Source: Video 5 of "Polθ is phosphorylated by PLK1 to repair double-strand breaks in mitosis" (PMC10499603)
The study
The authors tag Polθ with a fluorescent protein in cultured human cells and ask where it goes, and how it is controlled, in different phases of the cell cycle, comparing normal cells with cells lacking BRCA2, which are deficient in homologous recombination.

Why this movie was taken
It follows Polθ over time in single living BRCA2−/− cells (RPE-1, human retinal epithelium, also TP53−/− and with their own POLQ gene removed). Palbociclib, which blocks cells in G1, was added 30 min before filming. Green is GFP–Polθ; red is mCherry–PCNA, whose changing pattern marks cell cycle phase; overlap looks yellow-orange. Bright Polθ spots are called foci, or nuclear bodies when large. Spinning-disk confocal, 40× objective, one merged panel. One frame every 10 min, clock printed from 0 to 510 min; the cycle phase is printed at lower right (G2 in the first frame, G1 in the last). The scale bar is probably 5 µm, but its length is not stated for this movie.

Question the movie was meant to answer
How does the distribution of GFP–Polθ in the nucleus change over time in these cells, and in which cell cycle phases?

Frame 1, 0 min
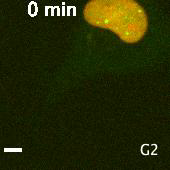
This human cell lacks BRCA2, so it cannot load RAD51 properly onto resected DNA ends and loses its main accurate route, homologous recombination, for repairing breaks and protecting stalled forks. In other work, such cells depend on Polθ, which anneals short microhomologies between two resected ends and fills in the gaps, an error-prone process called theta-mediated end joining. Here GFP–Polθ replaces the cell's own enzyme, and mCherry–PCNA, the replication clamp, reports cycle phase. The experiment asks when Polθ gathers at particular sites and when it stays dispersed. Palbociclib inhibits CDK4/6, which acts before S phase, so a cell already in G2 should still be able to divide, with its daughters then held in G1.

The cell is now in interphase, with a smooth, intact, indented nucleus. PCNA fills it without the bright replication foci of S phase, which fits the printed G2 label. Most Polθ is spread through the nucleoplasm, but a few discrete foci stand out, one brighter than the rest. These probably mark lesions carried over from replication and not repaired without BRCA2, although Polθ alone cannot show that DNA is broken there. The cytoplasm gives only a faint GFP signal, so Polθ is predominantly nuclear.

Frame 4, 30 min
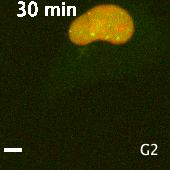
The cell is still in G2, with an intact nuclear envelope, PCNA dispersed and no sign of chromosome condensation or rounding up for mitosis. Its brightest Polθ focus can be followed throughout, so at least this assembly lasts for half an hour. That fits a stable structure, probably an unresolved lesion where Polθ molecules may keep exchanging, better than a chance cluster. The focus stands out less by 30 min, while small faint spots remain elsewhere in the nucleus. Polθ may be leaving it, but the nucleus has also turned and shifted, so the focus could simply have moved out of the optical section; a single plane cannot show that repair has finished.

The whole nucleus moves and rotates within the cell, as cytoskeletal forces commonly make nuclei do. A faint cytoplasmic patch stays near its indented side, possibly around the centrosome, though autofluorescence could also explain it.

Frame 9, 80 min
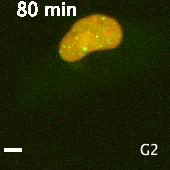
Polθ is being held at one long-lived site in this G2 nucleus. The main focus stays in the same place beside the nuclear indentation as the nucleus turns. It is weakest at 30 min and then recovers, but by 80 min it is only about as strong as at the start, so it is persisting rather than clearly growing. My earlier suggestion that Polθ might be leaving it is therefore not supported; the dimming was probably a shift in focal plane. A second focus near the opposite, convex edge also persists, while smaller ones come and go, either by brief binding or by moving through the optical section, so their number is not a reliable count of new lesions.

The main focus is rich in Polθ without a matching PCNA focus, which argues against active replication there. Without BRCA2, resected DNA probably stays unrepaired and keeps binding Polθ, so recruitment need not mean end joining is being completed. Dispersed Polθ rises slightly by 80 min while PCNA stays level, possibly because more enzyme is being made. The nucleus remains intact, with no sign of mitotic entry.

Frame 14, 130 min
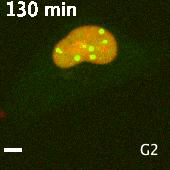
Polθ moves into a few large nuclear bodies while the cell remains in G2. The body beside the indentation grows first, from about 90 min, and is close to its full size by about 110 min. Others then enlarge quickly, so by 130 min about five rounded bodies are present, plus a bright doublet at one end of the nucleus. Neighbouring spots draw together at that end, and a pair near the convex edge gives way to a single body, so merging probably contributes as well as recruitment. Dispersed GFP–Polθ keeps rising until about 100–110 min, so the first body grows without draining the nucleoplasm. It then falls by roughly 15% by 130 min, as the other bodies enlarge and PCNA stays level, which fits a shift from the free pool.

Polθ build-up is therefore not confined to the oldest site, and at least some of the small spots were precursors. Bodies this large hold far more Polθ than one break should need, so they may be clustered lesions or condensate-like assemblies. PCNA still forms no matching foci, and the nucleus stays intact, so this precedes visible mitotic entry.

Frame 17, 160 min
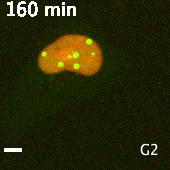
Polθ is being concentrated into fewer, more uniform nuclear bodies while the cell remains in G2. The central body, the body near the convex edge and the one on the far side of the indentation all enlarge or brighten, while a smaller neighbour of the convex-edge body shrinks to a faint spot by 150 min. The doublet at the narrow end loses its smaller partner and becomes one round body by 150 min, through fusion or loss of Polθ from that partner.

The nucleoplasm shifts further toward PCNA, as expected if the bodies draw on a limited free Polθ pool. Growth of large bodies beside shrinking ones suggests competition for that pool, as in condensate coarsening, although repair at the small site or a focal shift could also explain its fading. The original body beside the indentation stops growing and looks slightly weaker at 160 min, so growth is not uniform. The main bodies keep their relative positions as the nucleus moves, probably because they are anchored to chromatin. There is still no sign of mitotic entry.

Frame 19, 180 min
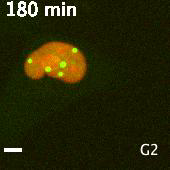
The Polθ bodies have probably passed their phase of rapid growth, and the cell now holds a stable set of five while still in G2. No new large body forms. The small spot near the convex edge fades by 170 min and is barely detectable at 180 min, and the faint one next to the central body also disappears, so Polθ remains mainly in the large bodies. The central body becomes slightly larger while its neighbour beside the indentation, which had been growing, shrinks. This fits competition for Polθ, though tilting of the nucleus through the optical section could produce the same difference.

These two bodies move closer by 170 min and then separate somewhat without fusing, so proximity alone does not make them merge; chromatin attachment probably keeps them apart. The nucleus drifts and its indentation sharpens, probably under cytoskeletal force, but its boundary stays intact and PCNA remains nuclear, with no sign of mitosis.

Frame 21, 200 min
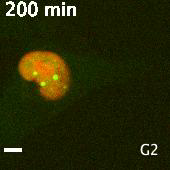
The Polθ bodies have stopped growing, and several now give less signal while the cell is still in G2. All five are present at 190 min, but the ones at the narrow end and the convex edge have already weakened. By 200 min the narrow-end body is no longer visible, the convex-edge body is only a faint spot, and the central body is smaller. Polθ may be starting to return to the nucleoplasm, which looks more mottled.

The nucleus has also turned, bent more deeply around its indentation and developed a blurred convex margin, so peripheral bodies may simply have left the optical section; I would not yet call this disassembly or completed repair. The body beside the indentation brightens again at 190 min, which weakens my argument that it was losing Polθ to its neighbour and favours a focal change. The more compact nuclear profile could reflect early rounding before mitosis, but PCNA remains nuclear and the boundary is intact.

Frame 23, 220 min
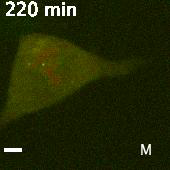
The cell has entered mitosis, and its large Polθ bodies come apart as it does so. By 210 min none remains. Most Polθ and PCNA are still within the strongly folded nucleus, but nuclear PCNA has fallen by roughly a quarter and is appearing in the cytoplasm, while dispersed nuclear Polθ is almost unchanged. The higher proportion of Polθ is therefore mainly due to PCNA leaving, probably because the nuclear envelope is starting to fail. One patch beside the fold keeps bright PCNA. The losses at 200 min were probably early disassembly, at least in part, rather than only a focal shift.

By 220 min both proteins fill the whole cell, showing that the nuclear envelope has broken down. Irregular bands richer in PCNA than their surroundings, with no comparable Polθ enrichment, probably mark condensed chromosomes. Mitotic kinases such as CDK1 and PLK1 may dissolve the bodies, but this does not show that the lesions were repaired. Two tiny spots near the bands could be residual or new Polθ foci; in other work, PLK1-phosphorylated Polθ binds TOPBP1 and is recruited to mitotic chromosomes (PMC12661054). As expected, palbociclib has not stopped this G2 cell from entering division.

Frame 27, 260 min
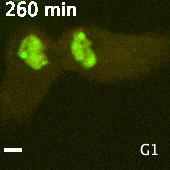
The cell completes mitosis, and Polθ then loads rapidly onto the chromosomes of both daughters. At 230 min the chromosomes form a metaphase plate that is enriched in PCNA but slightly poorer in Polθ than the cytoplasm beside it. Two tiny Polθ foci beside it argue for mitotic lesions rather than chance specks. By 240 min the chromosome sets have separated, with a focus near each, though 10-min sampling cannot prove they are the same two.

At 250 min, as cytokinesis pinches the cell, Polθ gathers in patches, mainly along the pole-facing sides of the chromosome masses. By 260 min it fills both lumpy G1 nuclei, with brighter bodies. PCNA is concentrated there too, but only about threefold over the cytoplasm, against about sevenfold for Polθ, so the cytoplasm is depleted of Polθ while keeping much of its PCNA. This selectivity suggests chromatin binding as well as nuclear import, probably permitted by falling CDK1 activity and phosphatase action at mitotic exit. Such widespread loading exceeds what a few inherited breaks should need, so it may not mark damage alone.

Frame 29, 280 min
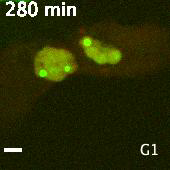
Both daughters are rebuilding interphase nuclei in early G1, and their Polθ resolves from a patchy coat over the chromosomes into a dispersed pool plus a few large nuclear bodies. The nucleus of one daughter expands and rounds, while its sister's stays narrow and curved. PCNA rises relative to Polθ in both, probably through renewed import as the chromatin decondenses. Swelling may dilute Polθ, but its patches also smooth out, so the widespread loading at 260 min was probably largely transient.

Bright sites already present at 260 min become compact, round bodies by 270 min and persist: two in the rounder nucleus, one at the tip of the other. In other work, 53BP1 bodies in G1 shelter lesions inherited through mitosis; these Polθ bodies may be comparable, although descent from the mitotic foci is unproven. The smaller body lies in a nuclear bulge facing the sister, possibly late-segregating chromatin being drawn into the nucleus. PCNA forms no matching foci, so replication is an unlikely cause.

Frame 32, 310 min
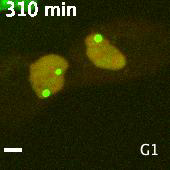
The daughters continue rebuilding their G1 nuclei, and Polθ is now divided between a thinning nucleoplasmic pool and three persistent bodies. Dispersed Polθ falls steadily relative to PCNA in both nuclei, while the cytoplasm loses PCNA signal, so continuing PCNA import probably accounts for part of the shift. Nuclear swelling may also dilute Polθ, and some may be degraded. The bodies barely change in size and no new ones form, so there is little sign that they are taking up the lost pool, although their saturated centres could hide some gain.

Each body can be followed throughout as its nucleus turns and reshapes, which suggests anchoring to chromatin or the nuclear periphery. The curved nucleus fills out into an oval by 300 min, and its sister's bulge is absorbed by 290 min, leaving the smaller body inside a smoother margin; this fits chromatin being drawn in. PCNA stays diffuse, as expected in G1, but it is too soon after division to credit palbociclib.

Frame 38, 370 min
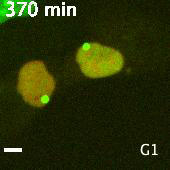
One daughter loses the smaller of its two Polθ bodies, so the G1 bodies are not all equally stable. This body, once in the nuclear bulge, shrinks progressively from 320 min, is a small spot at 340 min and is gone by 350 min. Its gradual shrinkage in place fits disassembly, perhaps because the lesion was repaired or Polθ was released, though drift out of the optical section remains possible. Coarsening would predict growth of the larger body, but this stays about the same size, so any transfer to it is small or hidden by saturation.

The other two bodies persist at the nuclear margin as their nuclei reshape, which strengthens the case for anchoring there. The sisters now diverge: dispersed Polθ in the expanding nucleus rises by about a third between 310 and 370 min, reversing its earlier fall, while its sister changes little. PCNA in the expanding nucleus stays almost level, so this is a gain of Polθ rather than a loss of PCNA. Its body begins to shrink from about 350 min, after the rise has started, and most of it is still there at 370 min. Release can therefore supply only part of the gain, and new Polθ synthesis and import are likelier sources. PCNA forms no replication foci, consistent with G1.

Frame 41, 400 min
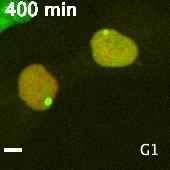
The daughter with more dispersed Polθ goes on losing its remaining nuclear body, while its sister keeps hers. The body, already somewhat smaller at 370 min, shrinks further with each step and is a small, weaker spot at the nuclear margin by 400 min. This resembles the earlier loss of the smaller body, so gradual disassembly is the likelier reading, although this nucleus travels several micrometres away from its sister and may have tilted the body out of the optical section.

The nucleoplasm shows no clear matching gain in Polθ. Most of its rise was complete by 370 min, when most of the body was still present, and the dispersed pool then stays level while the rest is lost. This supports a source other than this body; the released amount would also be small once spread through the nucleus. The sister's body is only slightly smaller, so disassembly appears to be set locally at each site or cell, perhaps by when its lesion is resolved, rather than by a shared G1 timer. PCNA stays diffuse, with no sign of S phase.

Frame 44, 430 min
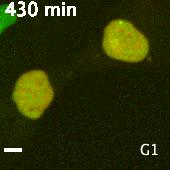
The sister daughter now disassembles its only Polθ body as well, so both G1 cells are clearing the structures they formed after division. Its body is slightly smaller at 410 min, clearly smaller at 420 min and absent at 430 min. That final step is abrupt enough for drift out of the optical section to contribute. In the other daughter, the remaining body continues to shrink more slowly to a tiny marginal focus.

As the sister's body shrinks, its dispersed Polθ rises by about a quarter and comes to nearly match the other nucleus. PCNA does not fall, so this is a gain of Polθ. Released Polθ may contribute, but one small body may not supply enough, so new Polθ synthesis and import are also likely. In the other daughter a similar rise began slightly before its body started to shrink and overlapped with the early loss, so I gave too little weight to a shared G1 programme: both may follow it with an offset, although completed repair remains possible. PCNA shows no clear S-phase foci.

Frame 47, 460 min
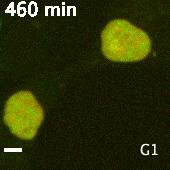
The daughters have now almost finished clearing their G1 Polθ bodies, and both nuclei are left with a mostly dispersed pool. The last marginal focus, in the daughter that began losing its bodies second, weakens from 430 min and by 460 min is only a faint spot, barely above the nucleoplasm. The nucleus changes shape little meanwhile, so gradual disassembly at the site is more likely than tilting out of focus.

In the sister, no body returns at any time point, although her nucleus travels several micrometres as the cell probably migrates. That makes true loss more likely than the focal drift I allowed for at 430 min. Dispersed Polθ rises slightly further in both nuclei while PCNA stays level, too broadly for one tiny focus to supply, so continued synthesis and import of Polθ is more plausible. Clearance could follow repair, or Polθ may simply leave unrepaired sites. PCNA still shows no replication foci, consistent with G1.

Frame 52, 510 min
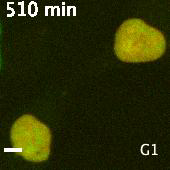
The daughters have now cleared their large Polθ bodies and keep the enzyme as a dispersed nuclear pool in G1. The last faint marginal focus can hardly be followed past 460 min, and no compact body forms or returns in either nucleus through 510 min, even as both nuclei travel several micrometres, probably as the cells migrate. That persistence favours real disassembly over focal drift, although it does not show that the underlying lesions were repaired.

From about 480 min, dispersed Polθ falls by roughly a tenth in both nuclei while PCNA stays level or rises only slightly, so the Polθ gain I described at 460 min does not continue. Polθ loss or GFP bleaching could explain this; a shift in focus should have dimmed PCNA as well. PCNA forms no replication foci, which fits G1, but the cells are only about 4.5 h past division, so a palbociclib block is still unproven.

Across the movie, this cell concentrates Polθ into bodies in G2, disperses it at mitotic entry, loads it broadly onto chromosomes at mitotic exit, then clears the remaining bodies during G1.

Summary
Without BRCA2, this cell cannot properly load RAD51 onto resected DNA, and in other work such cells depend on Polθ-mediated end joining. In G2, Polθ was mostly nucleoplasmic with a few foci (0 min). From about 90 min it gathered into large bodies, and by 160–180 min it lay in five main ones. The dispersed pool rose until about 100–110 min and then fell by about a third by 180 min, while nuclear PCNA stayed level. These bodies weakened from 190 min and were gone by 210 min, when PCNA was already leaking from the nucleus. By 220 min the nuclear envelope had broken down and Polθ filled the cell; at metaphase (230 min) it was slightly low on the PCNA-enriched chromosomes, with two tiny foci beside the plate. Polθ began gathering on the separated chromosomes at 250 min and covered both daughter nuclei by 260 min. This coat then thinned, leaving three G1 bodies. These disappeared between about 350 and 460 min, while the dispersed Polθ pool grew again, and Polθ stayed dispersed to 510 min. Mitotic kinase and phosphatase activity probably drives the changes around division, but the movie does not test this.

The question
Polθ changes its distribution with cycle phase: foci growing into large nuclear bodies in G2 (0, 160 min), dispersal with tiny foci in mitosis (220–240 min), broad chromosome loading at mitotic exit (250–260 min), a few bodies in early G1 (270–370 min), then a dispersed nuclear pool (510 min). The movie answers the question clearly for this cell from G2 to G1, but only partly overall. It shows one cell and its two daughters, with no S phase and no BRCA2-proficient comparison. In the study's companion movies, another BRCA2−/− cell follows the same sequence, though some of its G1 bodies last to the end. Aphidicolin-treated cells not described as lacking BRCA2 show no comparable large G2 bodies, but do show mitotic foci, strong nuclear Polθ after division and G1 bodies. The large G2 bodies may therefore depend on BRCA2 loss, but drug treatment and expression also differ. This movie cannot show whether the bodies contain broken DNA or whether repair occurs, and a palbociclib arrest is unproven. Single-plane imaging also makes small foci unreliable to count.

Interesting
1. Large G2 bodies grow while small neighbours fade and the dispersed pool falls (130–160 min). Polθ may be shared through a limited pool, as in condensate coarsening, or moved to clustered lesions. I am moderately sure of the redistribution, but not of the mechanism; the pool keeps falling to 180 min after the bodies stop growing, so something else may also remove Polθ. Volumetric imaging with photobleaching recovery and RPA or γH2AX markers would test it.

2. Polθ coats daughter chromatin much more selectively than PCNA (260 min): about sevenfold over the cytoplasm, against about threefold. This suggests Polθ binds chromatin at mitotic exit, beyond what a few breaks need, although faster nuclear import could contribute. I am confident of the loading, less so of its cause; similar strong nuclear Polθ in companion movies not described as BRCA2-deficient suggests it does not require BRCA2 loss. DNA-binding and phosphosite mutants, or timed CDK1 or PLK1 inhibition, would separate these explanations.

3. The daughters clear their G1 bodies at different times, and in each, dispersed Polθ rises by a quarter or more around the loss of its last large body while PCNA does not fall. In one daughter most of that rise is complete before most of the body is lost, so release alone does not explain it and new Polθ is likely. A shared G1 programme may be offset between sisters, or each lesion may resolve independently. I am fairly sure of the timing, but from only one pair. Tracking many sister pairs with 53BP1, with and without Polθ inhibition, would test this.

